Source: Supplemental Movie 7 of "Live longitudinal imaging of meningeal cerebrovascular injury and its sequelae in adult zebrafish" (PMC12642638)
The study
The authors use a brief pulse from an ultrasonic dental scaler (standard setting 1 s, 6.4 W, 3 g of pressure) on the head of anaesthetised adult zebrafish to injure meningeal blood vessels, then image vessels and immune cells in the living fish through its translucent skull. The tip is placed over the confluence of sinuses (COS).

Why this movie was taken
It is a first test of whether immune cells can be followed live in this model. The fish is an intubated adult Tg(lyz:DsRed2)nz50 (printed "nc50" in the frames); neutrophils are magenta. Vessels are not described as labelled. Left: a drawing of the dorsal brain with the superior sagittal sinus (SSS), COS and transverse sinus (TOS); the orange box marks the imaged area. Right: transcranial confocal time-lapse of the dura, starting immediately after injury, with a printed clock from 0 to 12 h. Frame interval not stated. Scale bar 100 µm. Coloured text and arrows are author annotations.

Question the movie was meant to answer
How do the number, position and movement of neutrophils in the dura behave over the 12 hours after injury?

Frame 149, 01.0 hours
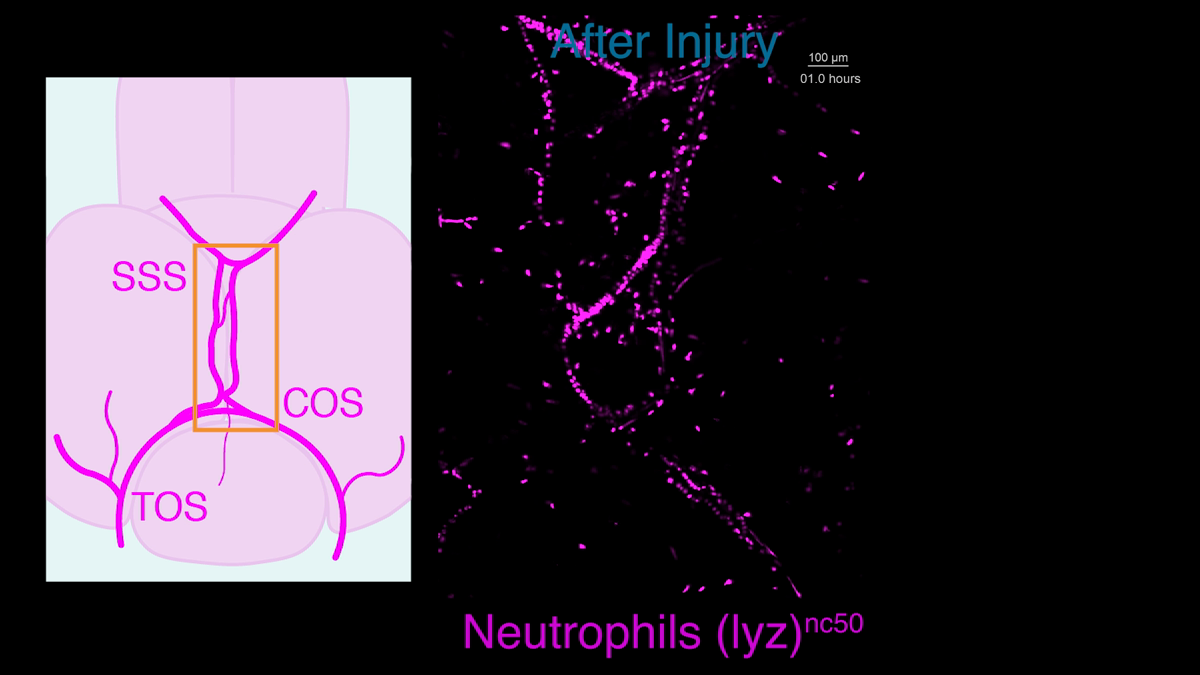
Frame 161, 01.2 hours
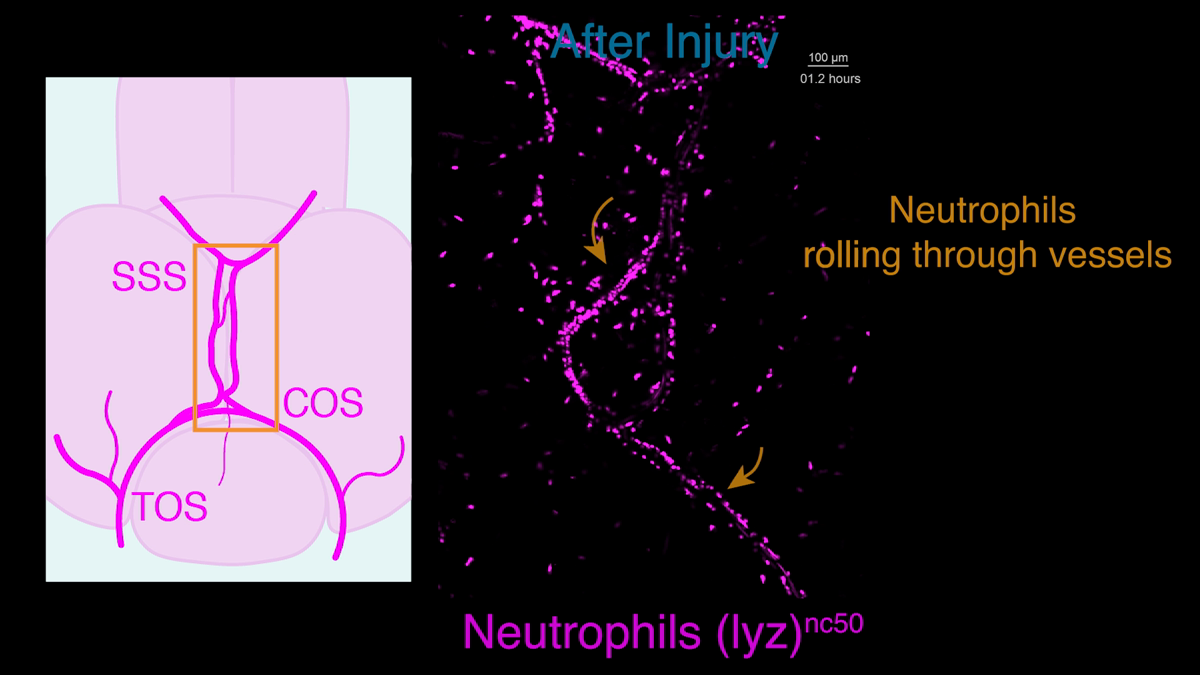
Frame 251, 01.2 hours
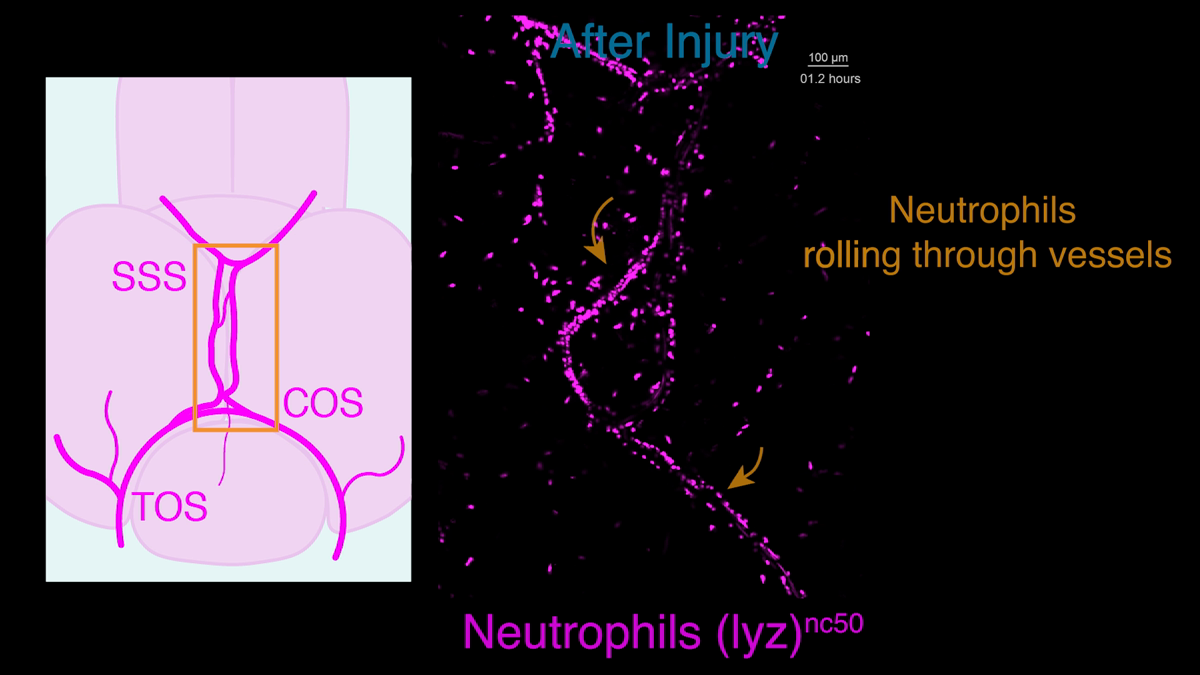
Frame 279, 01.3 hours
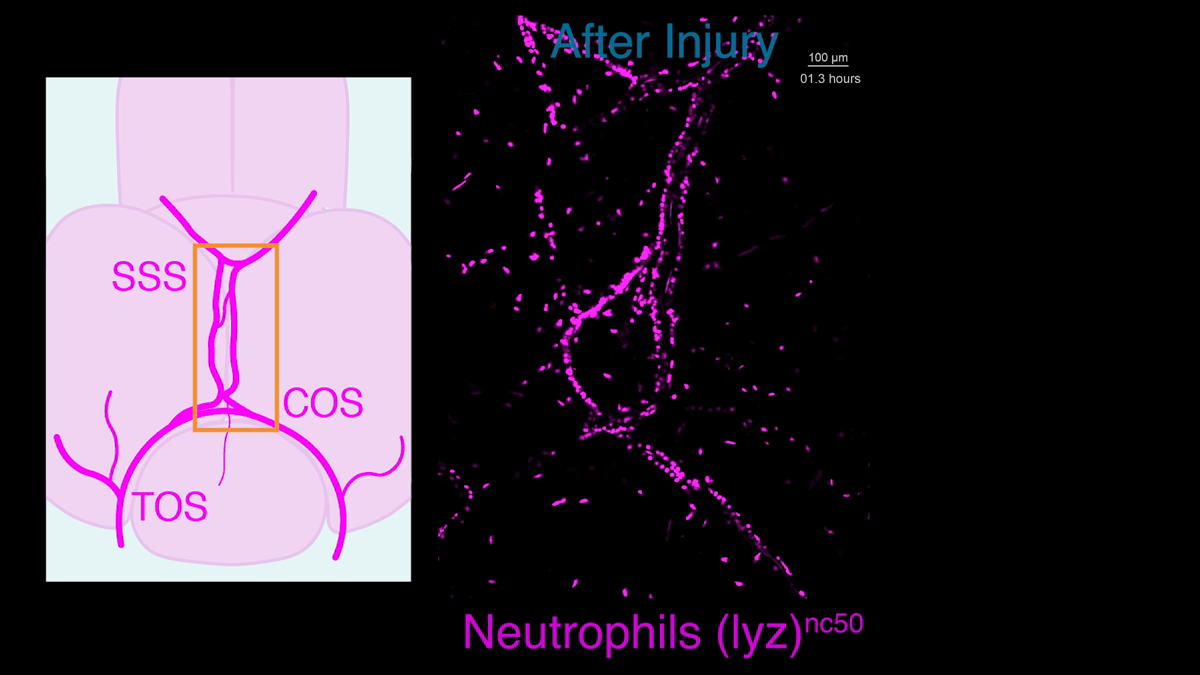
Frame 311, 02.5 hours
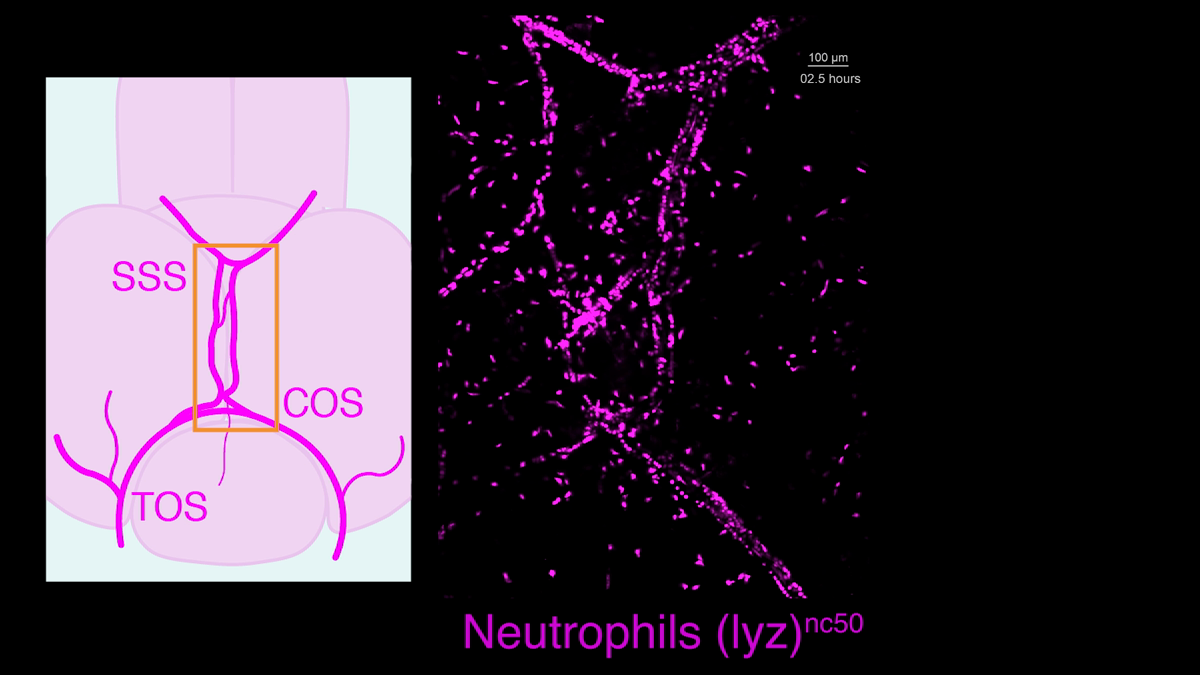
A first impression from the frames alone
Neutrophils travel in bursts, with packed stretches that change place between the diagonal path and the curve. Seen: the diagonal path is packed at 1.0 h and still packed at 1.5 h, when the upper curve has thinned. At 5.0 h both are lined. By 5.3 h the diagonal has emptied and the curve is packed from just above the junction downward, and at 7.0 h the curve is again the denser of the two. At 11.8 h the upper diagonal is briefly packed, then largely empties by 12.0 h. Inference: cells may be held in trains that release together. Possible causes are a plug that forms and clears, intermittent flow or flow reversal in a connecting vessel with little pressure difference, or clusters of rolling cells. Steady delivery with independent rolling would give smoother changes.

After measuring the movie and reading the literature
Neutrophil "trains" are probably repeat images of cells
The packed lines of neutrophils that seem to come and go in brain-surface vessels are probably mostly a few moving cells, each recorded several times during one slow 3D scan taken every ten minutes, so they do not show cells held and released in bursts.

The question was whether neutrophils near the injured confluence travel in trains that are held and released between a diagonal vessel and a curved one.

The pixel changes exist. The upper diagonal is fully lined at 1.5 h and nearly so at 5.0 h but about half lined at 5.33 h, when the upper curve is full. Between those images, at 5.17 h, both had thinned (0.35 and 0.22). The movie holds only 73 distinct images, one per 10 minutes, of one fish. Over 46 of them, neighbouring images are nearly unrelated in all 11 paths (lag-1 correlation +0.11 to -0.39). Diagonal and curve do not trade places: they weakly fill together (r=+0.30), with no delayed transfer. Vessels elsewhere fluctuate as much.

The packed lines often look like strings of round beads, already present at 0 h, when neutrophils are few. The journal version states that a z-stack was taken every 10 minutes. A neutrophil rolling while the microscope steps through depth would be recorded at a new place in each slice.

Movie 8, a fast single-plane recording, tests whether that mechanism is sufficient. In 222 frames free of drawn tracks, one day after injury, the measured lane holds 1.66 spots per frame, and 0 of 222 frames are more than half occupied. When 16 consecutive frames are projected, 7 of 10 are, with a range of 0.41-0.92, similar to Movie 7. Arrivals past fixed gates are no burstier than chance (Fano 0.77-0.96, a check, overlay frames included), and a simulation with assumed speeds gives equally large swings from independent cells.

Several results are weak or against. Regular bead spacing was not significant in Movie 7 (p 0.07-0.54). Before injury only 4 of 32 projections made long strings, and only 1 of the 4 strictly came from one spot at a time. Overlay-free frames may favour quiet periods. Movie 8 is one fish, one day later, in the SSS rather than at this junction. Cells there move toward the front of the head, but direction at the junction in Movie 7 was not measured.

I judge the "bursts" to be largely an imaging effect on real, increasing traffic (about 80%). Sufficiency is shown in one fish; that it operates in Movie 7 is inferred, because its slices are unavailable. Flow switching at the junction is not excluded, but rests on one uncorrected correlation. The practical caution is that counts of luminal cells here may include the same neutrophil more than once. The passages read in the preprint, its neutrophil and flow figures, and the journal version do not discuss this.

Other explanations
1. Switching or intermittent flow at the junction (about 7%). For: the lower-left branch goes from 0.00 to 1.00, and upper diagonal against it gives r=-0.32, p=0.03. Against: 1 of 15 pairs at lag 0 in that direction, among about 45 tests, uncorrected; the curve does not oppose the branch (r=+0.07, p=0.64). Chance arrivals in a short vessel give equal swings. Moving tracks in the Movie 8 kymographs run toward the front of the head, but that is not this junction. Not excluded.

2. Real clusters of rolling cells (about 6%). For: a group of tracks in Movie 8 near frames 85-115; arrests of about 20-30 frames; spots per frame slightly over-dispersed (Fano 1.42, inflated by drawn tracks). Against: gate arrivals do not exceed chance.

3. Plug that forms and clears (about 4%). For: a persistent cluster at the lower diagonal. Against: no persistence over 10 min elsewhere and no lagged link. Thrombocytes are not labelled, so untested.

4. Splice, held frames, drift, saturation (about 3%). Held annotation frames repeat one image, but 73 distinct images are evenly spaced and drift is under 1 px. Clipping at 255 prevents reading density from brightness.

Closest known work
PMC13107746 (opened, passages) is nearest: journal version of the same study, apparently the same movie. Same: z-stacks every 10 min, single-plane fast imaging for speed, neutrophils transiting vessels. Different: no trains, alternation or repeat-image effect in the passages read. What is left as new is only a caution about counting luminal cells.

PMC5499208 (abstract only): maximum projection can create misleading structures; about depth, not moving cells.

PMC9270315 (abstract only): models predict flow oscillation in a three-node network with a redundant vessel; resembles the switching rival, no neutrophils.

PMC8298094 (abstract only): neutrophil swarming in zebrafish larvae; tissue clusters, not luminal trains.

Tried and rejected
Drift, splicing and repeated frames. Anticorrelation or delayed transfer between diagonal and curve: positive at lag 0, nothing at lag 1. Curve against lower-left branch, which looked convincing by eye in a check: r=+0.07. Isolated lag-1 hits among about 45 tests: upper to lower curve r=-0.41, p=0.009; lower-left to upper-left branch r=-0.39, p=0.01; not pursued. Movie 8 counts in checks contained tissue cells or drawn tracks (151 of 373 frames at 1 day carry overlay on the measured lane) and were replaced by overlay-free counts; the arrival statistics of a check were not redone. The claim that pre-injury strings are single cells was tested and narrowed: strictly 1 of 4.

